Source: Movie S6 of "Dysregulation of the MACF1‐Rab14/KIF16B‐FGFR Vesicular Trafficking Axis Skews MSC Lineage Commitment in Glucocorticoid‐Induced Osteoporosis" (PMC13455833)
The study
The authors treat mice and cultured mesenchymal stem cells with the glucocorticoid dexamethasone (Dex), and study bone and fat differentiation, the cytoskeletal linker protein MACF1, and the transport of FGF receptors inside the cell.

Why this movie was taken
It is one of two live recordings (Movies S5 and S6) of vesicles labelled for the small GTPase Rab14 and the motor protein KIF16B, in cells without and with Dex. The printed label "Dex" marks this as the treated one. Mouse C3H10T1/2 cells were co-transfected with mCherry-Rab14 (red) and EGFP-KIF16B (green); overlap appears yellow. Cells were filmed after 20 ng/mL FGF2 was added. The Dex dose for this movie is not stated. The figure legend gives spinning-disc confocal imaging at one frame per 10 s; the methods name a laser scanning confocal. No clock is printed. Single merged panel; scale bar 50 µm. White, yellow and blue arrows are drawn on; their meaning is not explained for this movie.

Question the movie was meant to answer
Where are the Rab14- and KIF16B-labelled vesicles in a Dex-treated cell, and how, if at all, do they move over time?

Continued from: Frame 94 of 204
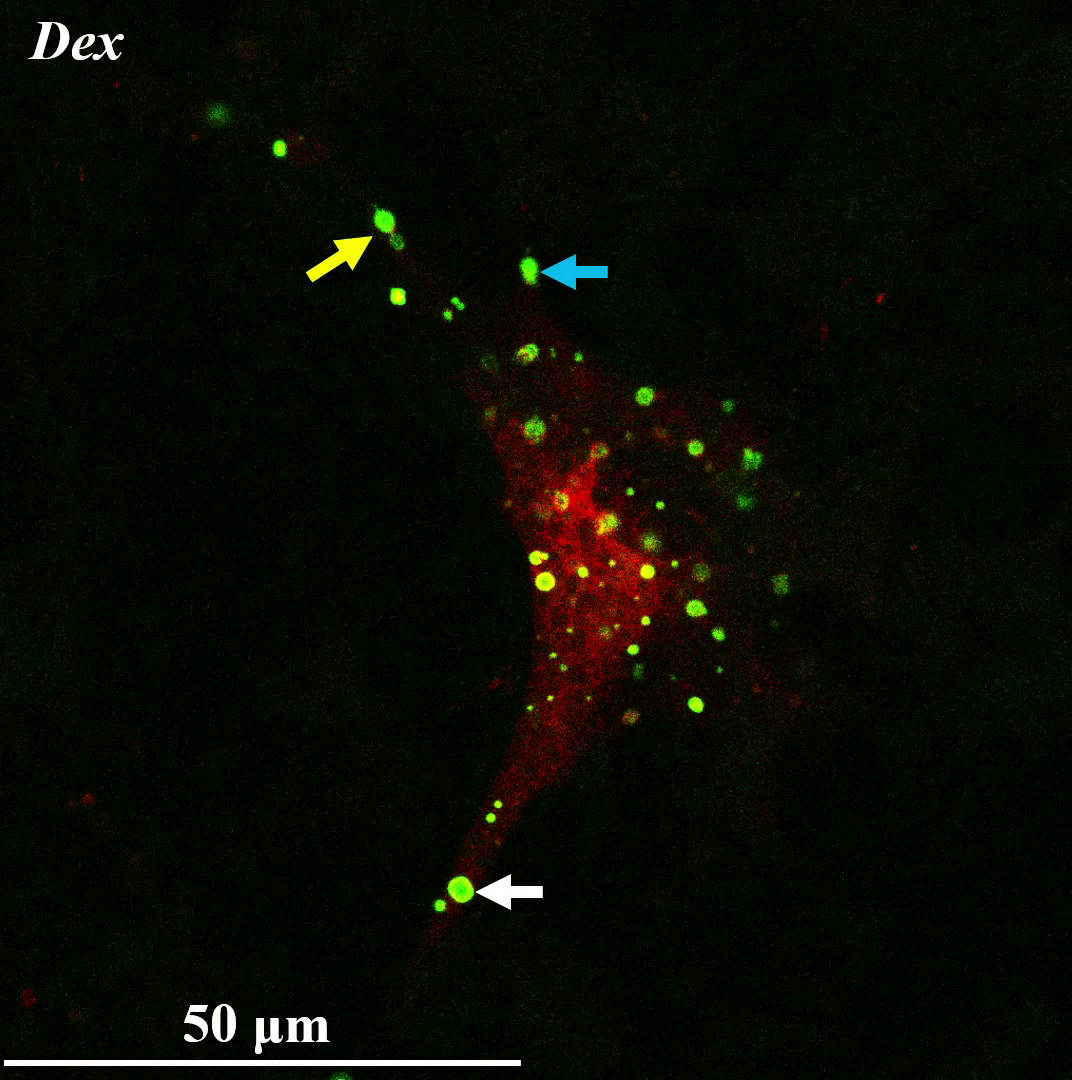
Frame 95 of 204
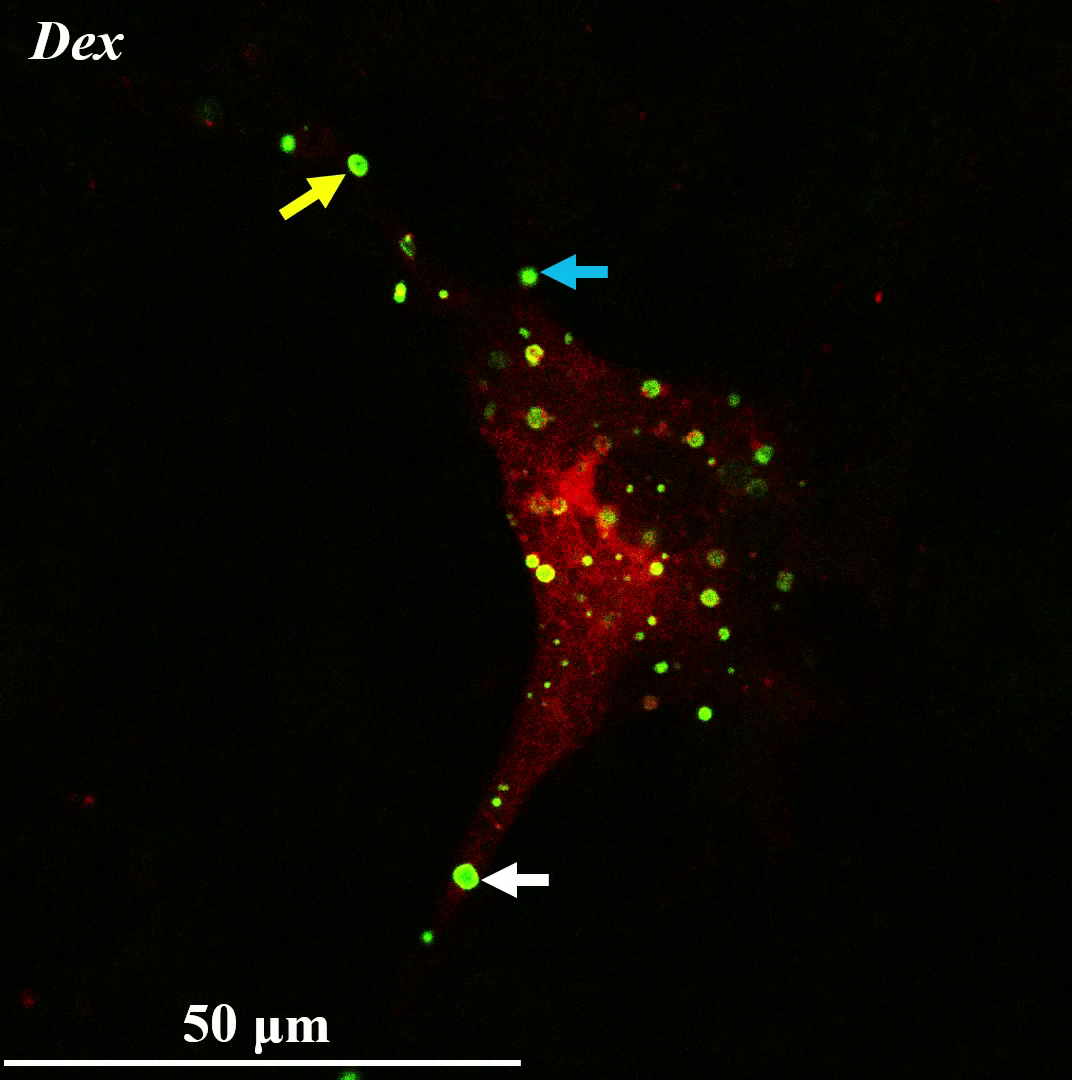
The KIF16B-bearing endosomes now move in opposite directions within the same process, strengthening the case for transport of individual carriers. If the arrow follows the same body, the yellow-arrowed endosome has moved about 5.5 µm outward, undoing its earlier inward movement. Its dim neighbour lies about 1 µm closer to the cell body, and the body nearer the tip shifts about 1 µm, mostly sideways. In the opposite process, the large white-arrowed body backs up about 1 µm while the smaller one beyond it advances about 3.5 µm.

Neither whole-process contraction nor cytoplasmic flow easily explains such divergence. It fits carriers switching between plus-end kinesins, possibly KIF16B, and dynein, though motors remain unidentified. Purified KIF16B and dynein on one vesicle are enough to produce such reversals (PMC10662051). The separated pair weakens the earlier suggestion of shared membrane, and the leading body's outward tail is gone.

Around the nucleus, large and small bodies now match the opening image far more closely than frame 47 did. That image was probably recorded near this time, so its difference from frame 47 should not be read as an outward run. Dex still leaves long outward displacements possible, but one step shows neither speed nor receptor delivery.

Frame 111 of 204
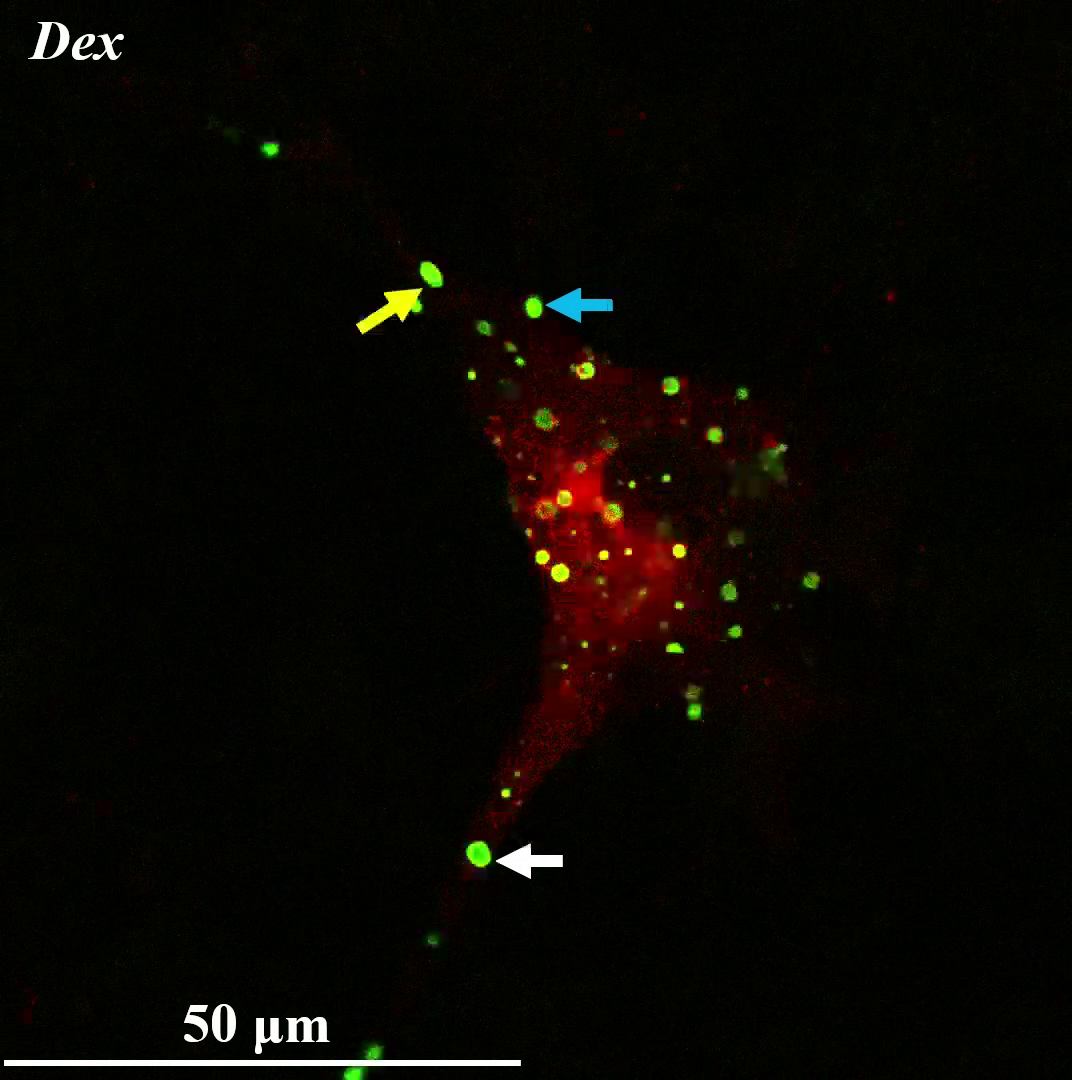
The arrowed KIF16B-bearing endosomes now all lie closer to the cell body. If the yellow arrow still marks the same body, it has travelled about 12.5 µm inward, against about 3 µm at the blue arrow and 2.5 µm at the white. The body nearest the thin tip shifts about 1.5 µm, partly outward, so uniform process retraction cannot explain the long return. Dynein-driven transport fits better, with membrane tension or local cytoplasmic flow possible.

This interval also places the opening image. Its white-, yellow- and blue-arrowed bodies, background specks and perinuclear layout all lie between frame 95 and this one, so it is most likely an intervening time point shown first. It puts the yellow-arrowed body partway, splitting the return into about 5 and 7 µm, and the apparent outward shift into frame 47 was not a real run.

Identity remains uncertain. The dim neighbour is gone from its site about 3.5 µm away; it may have brightened into focus here, fused, or moved inward to become a dim rimmed body newly seen at the base of the process. Several bodies around the nucleus shift 1–3 µm, many the same way, but background specks shift 1–1.6 µm, so part is drift. Carriers remain mobile under Dex, without sustained outward delivery.

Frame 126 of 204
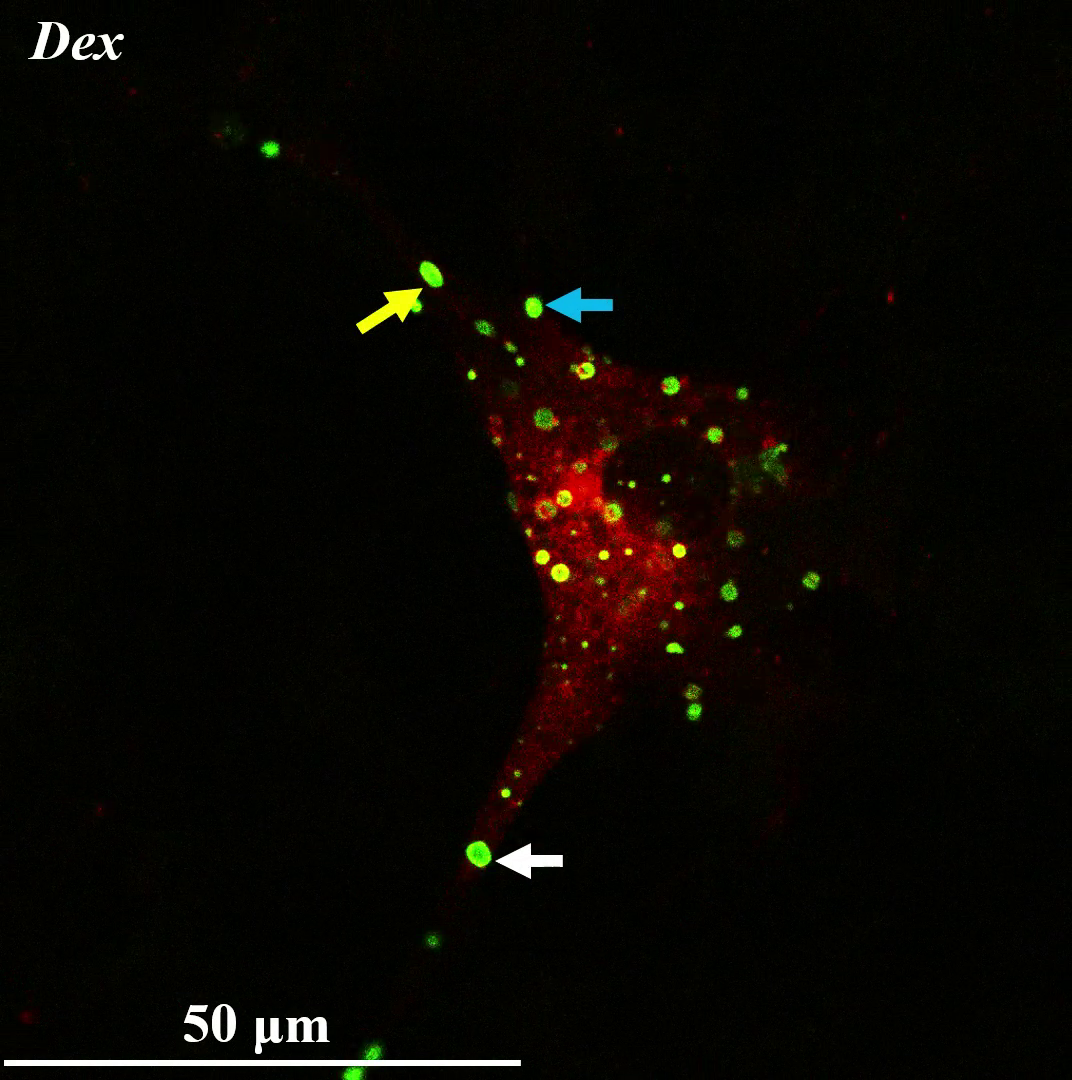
The cell shows no new transport over this interval: each KIF16B-bearing endosome keeps its place in both processes and around the nucleus. The Rab14-filled cytoplasm and sharp nuclear outline merely become clearer as compression eases on what is probably one held image, so Rab14 has not spread or been recruited.

The clearer view does help interpret the last step. The yellow- and white-arrowed bodies again show brighter KIF16B rims, supporting the view that their filling was not motor recruitment. The yellow-arrowed body is oval along the process, as expected if it is squeezed by the narrow process or pulled along it. A faint Rab14-containing strand still joins this region to the outer body, so the process remains continuous.

A small bright body partly hidden by the yellow arrowhead, about 3.5 µm away, is probably the body that has lain beside the thin process throughout, now about 2 µm closer to the cell body than at frame 95. It does not account for the missing dim neighbour, so the earlier possibilities for that body remain open.

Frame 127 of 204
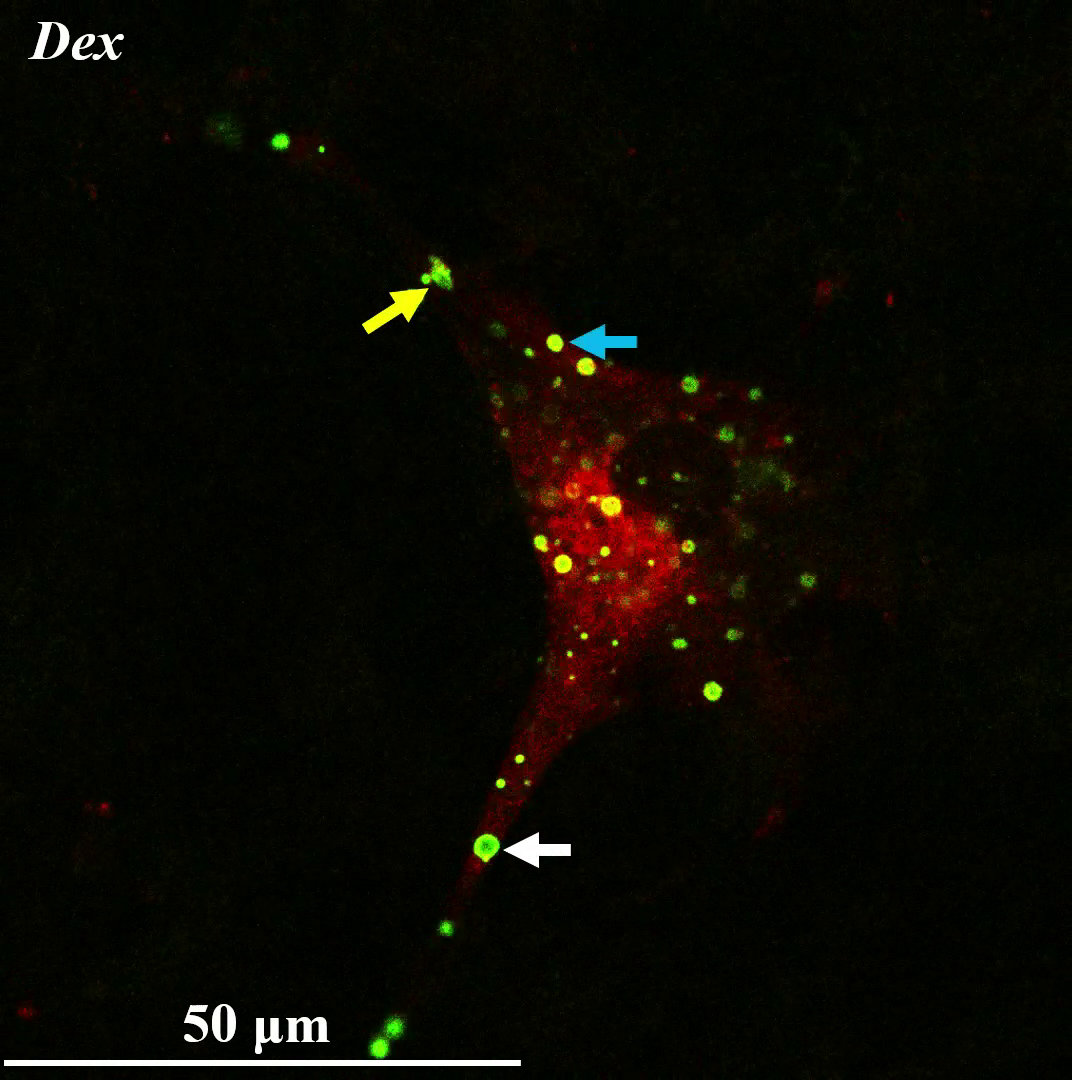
The cell carries its KIF16B-bearing endosomes inward again, but by what look like different routes. In the white-arrowed process, every large body retreats, and the shift grows with distance from the nucleus: about 1 µm at the arrow, 1.5 µm for the next body and 3 µm or more for the pair nearest the tip. That gradient fits shortening of the process, probably by actomyosin contraction, better than independent motor runs, although dynein could contribute.

The blue-arrowed body moves about 4 µm inward while the rimmed body just ahead barely shifts, suggesting local transport. Its greater Rab14 overlap may only reflect the thicker Rab14-filled cytoplasm around it. The yellow-arrowed body stays within 1 µm but becomes ragged, and a small body now touches it. Whether this is the body that lay beside the process is unclear, because the drawn arrow now covers that body's former place. Docking, tubulation or movement during the scan could explain the shape.

At the opposite margin, one bright body replaces a pair, so fusion or focus loss is possible. Outward delivery remains undemonstrated.

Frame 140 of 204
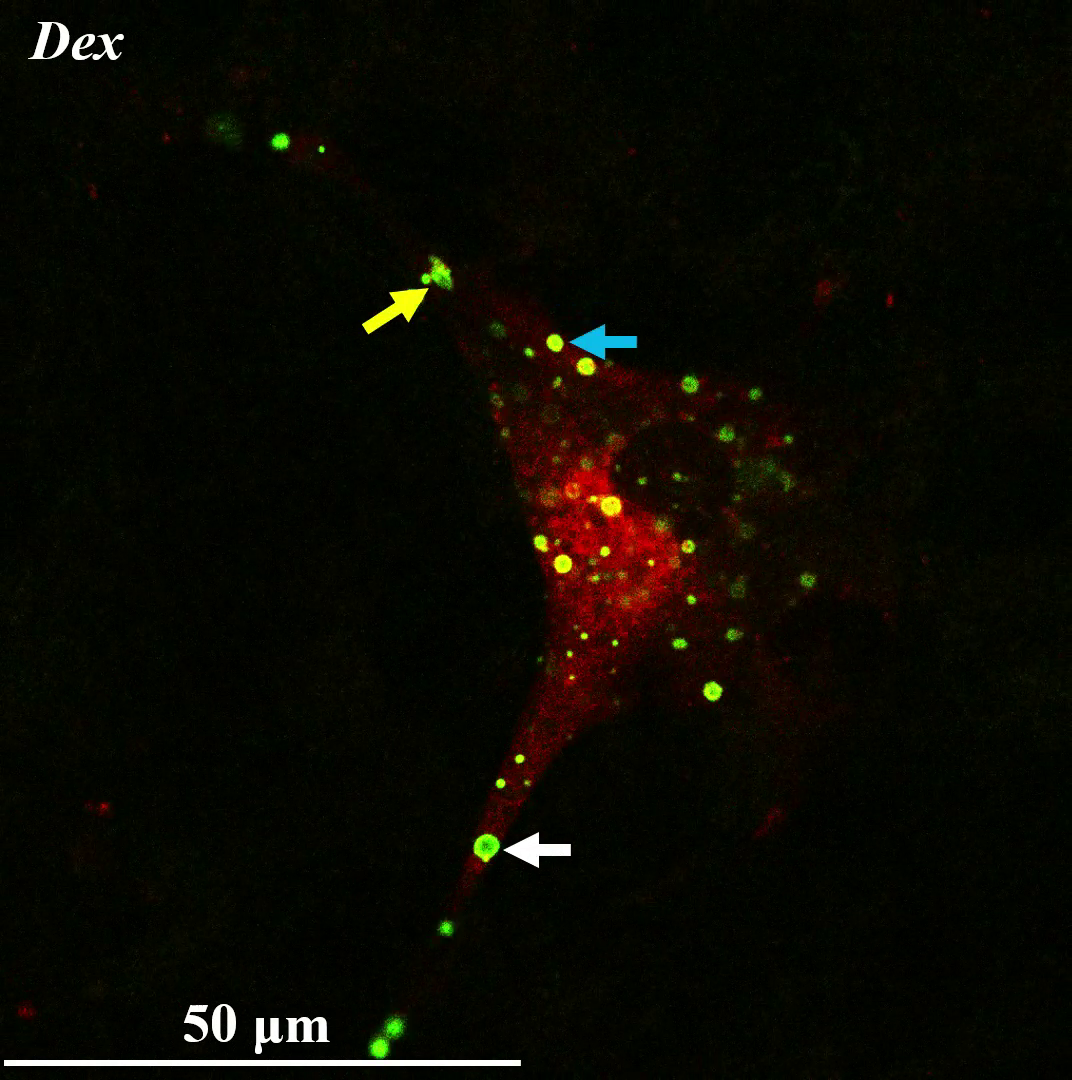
The cell shows no new transport over this interval: every KIF16B-bearing endosome keeps its place, shape and Rab14 overlap, and the perinuclear Rab14 pool is unchanged. Even the smallest bodies do not jitter, so this is most likely another held image and says nothing about whether Dex has parked the carriers.

The last step's ambiguities therefore remain. The ragged yellow-arrowed body keeps the same outline and touching neighbour, so docking, tubulation and movement during the scan cannot be separated. Likewise, the gradient of inward shifts in the white-arrowed process rests on one step and cannot show whether shortening continues.

The large white-arrowed body has a small bump on its tipward side where KIF16B and Rab14 signals overlap. This could be a membrane domain or bud where Rab14 and the motor meet, but a separate vesicle lying against it would look the same.

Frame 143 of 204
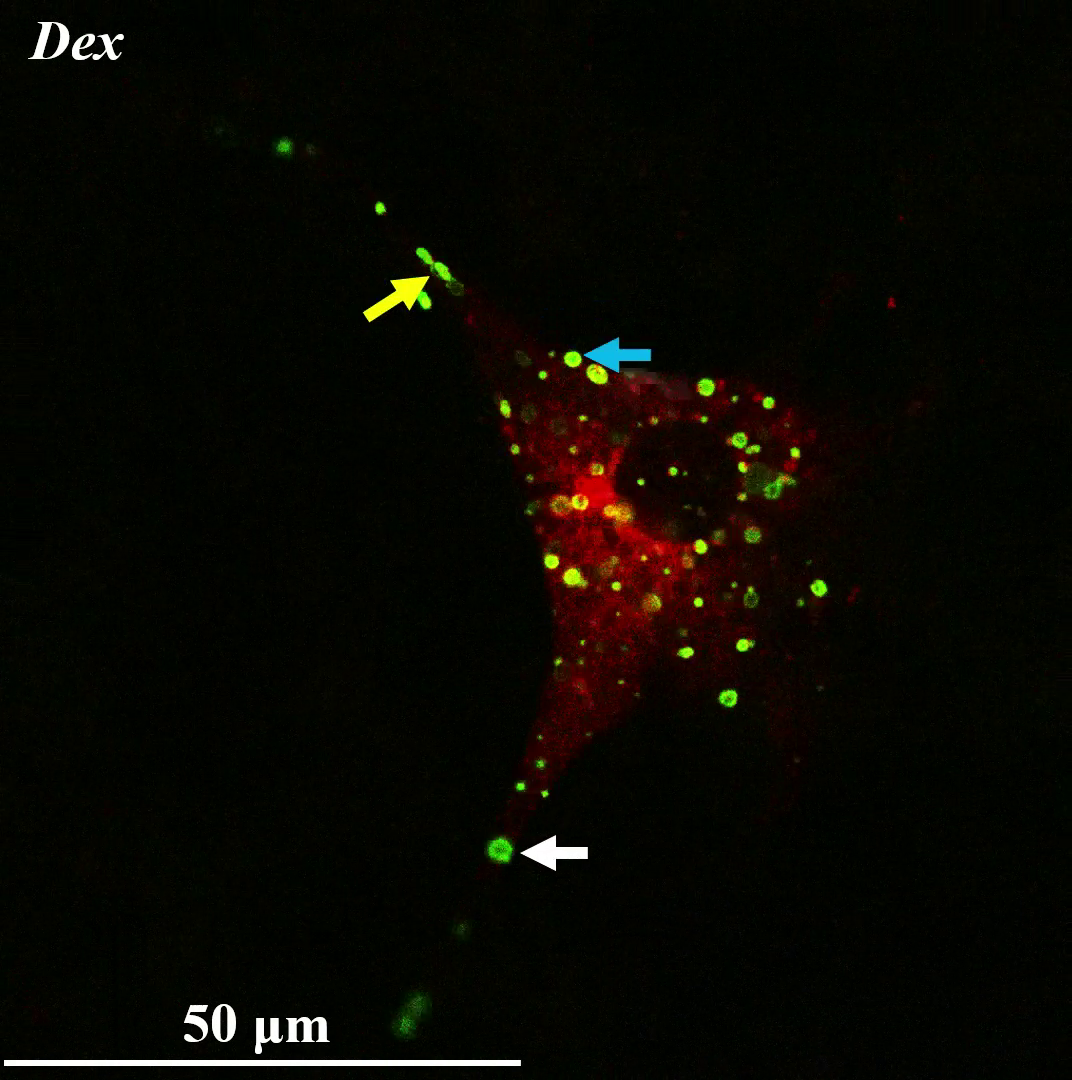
The ragged KIF16B-bearing structure at the yellow arrow has resolved into two bright, elongated bodies and a dimmer rim, roughly 2 µm apart along the process. Another bright body lies beside the arrow, and a small one sits about 8 µm farther out. The ragged outline was therefore probably a cluster or a tubulating endosome that has spread out or divided. Elongation along the likely microtubule axis fits motor pulling, but the small outer body could have left the cluster, arrived from the tip or entered focus.

Most bodies around the nucleus shift together by 1–1.5 µm, away from the nearly stationary thin tip, suggesting cell-body movement. The blue-arrowed body moves about 2 µm, so little independent transport is needed. In the white-arrowed process, only the tip pair retreats clearly, by about 3 µm, consistent with further tip retraction.

Sharper rims and extra bodies around the nucleus, with dimmer tips, indicate a focus change rather than KIF16B recruitment.

